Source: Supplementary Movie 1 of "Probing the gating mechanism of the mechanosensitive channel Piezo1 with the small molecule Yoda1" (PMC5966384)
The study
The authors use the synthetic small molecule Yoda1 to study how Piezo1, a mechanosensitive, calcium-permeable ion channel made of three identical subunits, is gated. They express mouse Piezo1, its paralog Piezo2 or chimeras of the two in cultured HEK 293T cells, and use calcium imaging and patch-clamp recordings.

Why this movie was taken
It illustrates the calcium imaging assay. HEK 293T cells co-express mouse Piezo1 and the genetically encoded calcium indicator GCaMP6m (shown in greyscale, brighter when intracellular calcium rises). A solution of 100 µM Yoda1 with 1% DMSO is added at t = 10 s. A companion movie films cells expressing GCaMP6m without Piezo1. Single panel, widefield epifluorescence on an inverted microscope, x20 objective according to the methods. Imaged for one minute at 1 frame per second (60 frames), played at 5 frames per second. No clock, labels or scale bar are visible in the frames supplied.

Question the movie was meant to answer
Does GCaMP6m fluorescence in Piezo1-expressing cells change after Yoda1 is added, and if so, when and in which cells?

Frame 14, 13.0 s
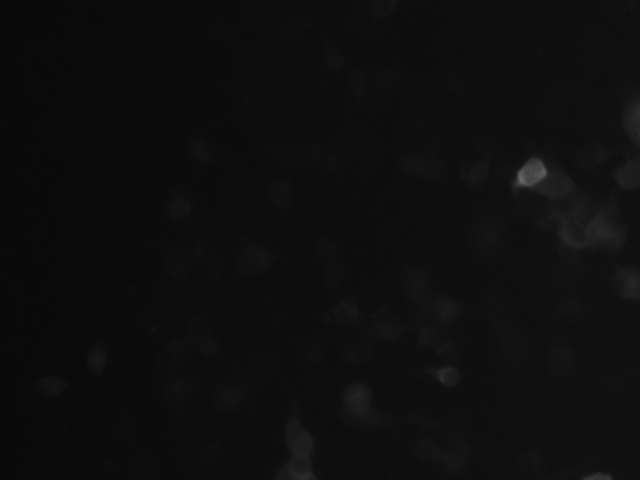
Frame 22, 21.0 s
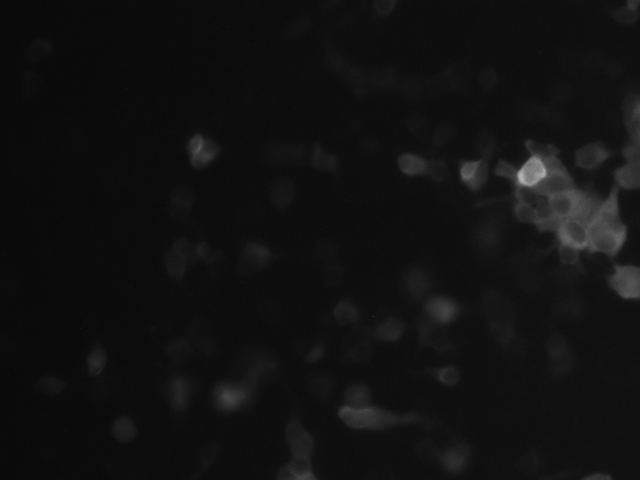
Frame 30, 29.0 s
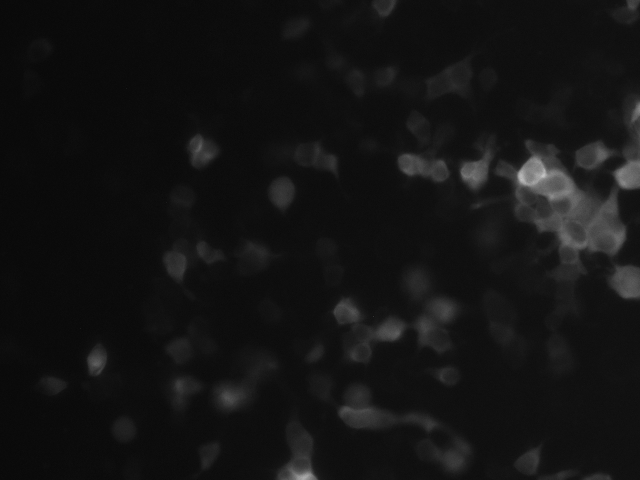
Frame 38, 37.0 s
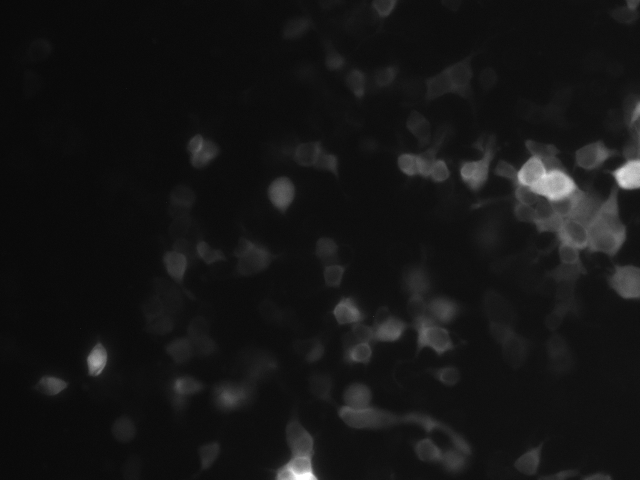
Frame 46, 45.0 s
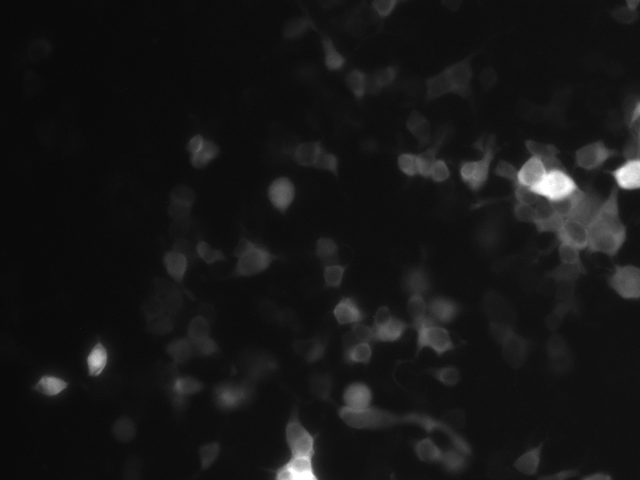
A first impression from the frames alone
Cells richest in resting indicator signal tend to fill slowly and late but end brightest. Seen: the second cell of the pair, the edge cell, the round cell and the stacked cells stand out at rest. They lag many initially invisible cells, ramp for tens of seconds and end near white. The notes report a later median half-rise for the brightest cells. Known: GCaMP binds calcium and adds buffering capacity. Inference: abundant GCaMP6m could slow the free-calcium rise, so part of the spread in Yoda1 'kinetics' would reflect the indicator rather than Piezo1. Plasmid competition leaving less Piezo1 in indicator-rich cells is an alternative. The first responder, also bright at rest, is a clear exception and shows that high indicator alone does not force a slow rise.

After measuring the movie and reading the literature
A few bright cells respond late to Yoda1
Eight of the eleven cells that glowed most before the drug filled with calcium signal well after their neighbours, but starting brightness did not predict speed among the other 55 cells, and this movie cannot say whether the indicator causes the delay.

The tests that would decide the cause, an indicator amount measured apart from calcium, Piezo1 level per cell, and a weakly buffering dye, cannot be run on this movie. The proposed graded relation also fails: among the 55 cells with low resting signal, brightness and half-rise time are unrelated (rho 0.01).

What is seen is narrower. The second cell of the pair, the edge cell, the round cell and the stacked cells have resting signals of 11 to 18 grey levels, against a median near 3.5 in dimmer cells, and reach half-rise at 31 to 49 s against 24.5 s. Of the 11 brightest cells, 8 lag their neighbours by at least 6.8 s; counting the touching stack once, 6 of 9. The group lag holds with the stack counted once (p=0.004) and without field-margin cells (p=0.029); a later start alone does not (p=0.15). Without three weak responders the half-rise difference is borderline (p=0.059). Only 7 of 11 are both late and bright at the end. The first responder is the fastest cell although its resting signal equals that of its slow neighbour. Twelve of the 20 slowest cells never become very bright.

Buffering by GCaMP is sound chemistry, and a toy model with assumed constants yields delays of this size if influx is fixed. The bright group's lower slope relative to amplitude fits it (p=0.006). Against it, Piezo1 and GCaMP6m share one vector, mPZ1-IRES-GC6, which removes plasmid competition and makes influx likely to rise with indicator; the same toy model then gives no slowing. Across cells absolute rise rate grows nearly in proportion to amplitude (log-log slope 0.82 to 0.93), unlike a fixed influx. I infer that differences in working Piezo1, cell condition and drug access account for most of the spread, with buffering possible in the brightest few. None of these was measured, and the neighbour lag shows that position alone is not enough.

The only other movie lacks Piezo1 and changes by about 31%, so repetition is untestable. Figs 1, 4 and 5 show calcium endpoints or a mean trace, not single-cell timing; the supplement adds no kinetics. The authors exclude unusually bright cells and use 1 min endpoints. They told referees most cells peak 5 to 15 s after agonist; 9 of 63 cells here reach 90% by then. The nearest opened paper, a buffering review, already gives the principle; only this small descriptive case is left.

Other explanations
A) GCaMP buffering in the brightest cells (about 30%). For: established chemistry; bright group has lower slope/amplitude (p=0.006), as buffering predicts; slow named cells accelerate gradually; a toy model with assumed constants gives half-time 6.4 s at 10 uM and 28.9 s at 60 uM GCaMP at fixed influx. Against: one mPZ1-IRES-GC6 vector makes influx likely to rise with indicator, and then the toy half-time does not lengthen; log-log slope of absolute rise rate on amplitude is 0.93+-0.07 (63 cells) or 0.82+-0.08 (amplitude>20), where fixed influx into dominant indicator predicts near 0, although 0.82 leaves a small shortfall that partial buffering could give; maximum vs t50 rho 0.03 in 49 plateaued cells, a set that leaves out the slowest bright cells; the first responder.
B) Plasmid competition: under 5%, single vector. Channel delivery to the membrane saturating while indicator keeps rising: possible, untested.
C) Resting brightness reflects resting calcium, thickness or health rather than indicator amount: partly likely; F/F0 spans 1.8-19, but F0/maximum does not predict t50 (rho -0.18, p=0.21, n=49).
D) Clipping or truncation: lowers t50 and maximum, so it cannot create the delay.
E) Non-Piezo1 drift: control dF/F0 0.31, too small.

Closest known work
Nearest opened: PMC11550887, review stating that indicators buffer calcium and GCaMP is predicted to add significantly; same principle, no Piezo1 and no per-cell timing in the passages read. PMC1800305 (opened): theory in which indicator adds to the calcium time constant; same principle, not GCaMP or Piezo1. PMC5904127 (opened): GCaMP level tracks nuclear accumulation and cell damage, and over-buffering is named as a general concern; neurons and L-type channels, not Yoda1 rise times. PMC4456433 (opened at passages): Yoda1 discovery, population readouts; solutions turn opaque above about 20 uM. PMC9699699 (abstract only): GCaMP cytotoxicity at high levels. Left as new: only the descriptive lag of 8 of 11 bright cells in one Piezo1-IRES-GCaMP6m field; my searches found no such report.

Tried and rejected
Graded F0-timing rule: lost without the brightest cells. Maximum as indicator proxy: rho with t50 0.13, p=0.28. F0/maximum: rho -0.18, p=0.21. Field margin or position as sole cause: lag persists. Later start as a separate effect: t10 p=0.15 with the stack counted once. Plasmid competition: single vector. Drift and Piezo1-independent rise: too small.

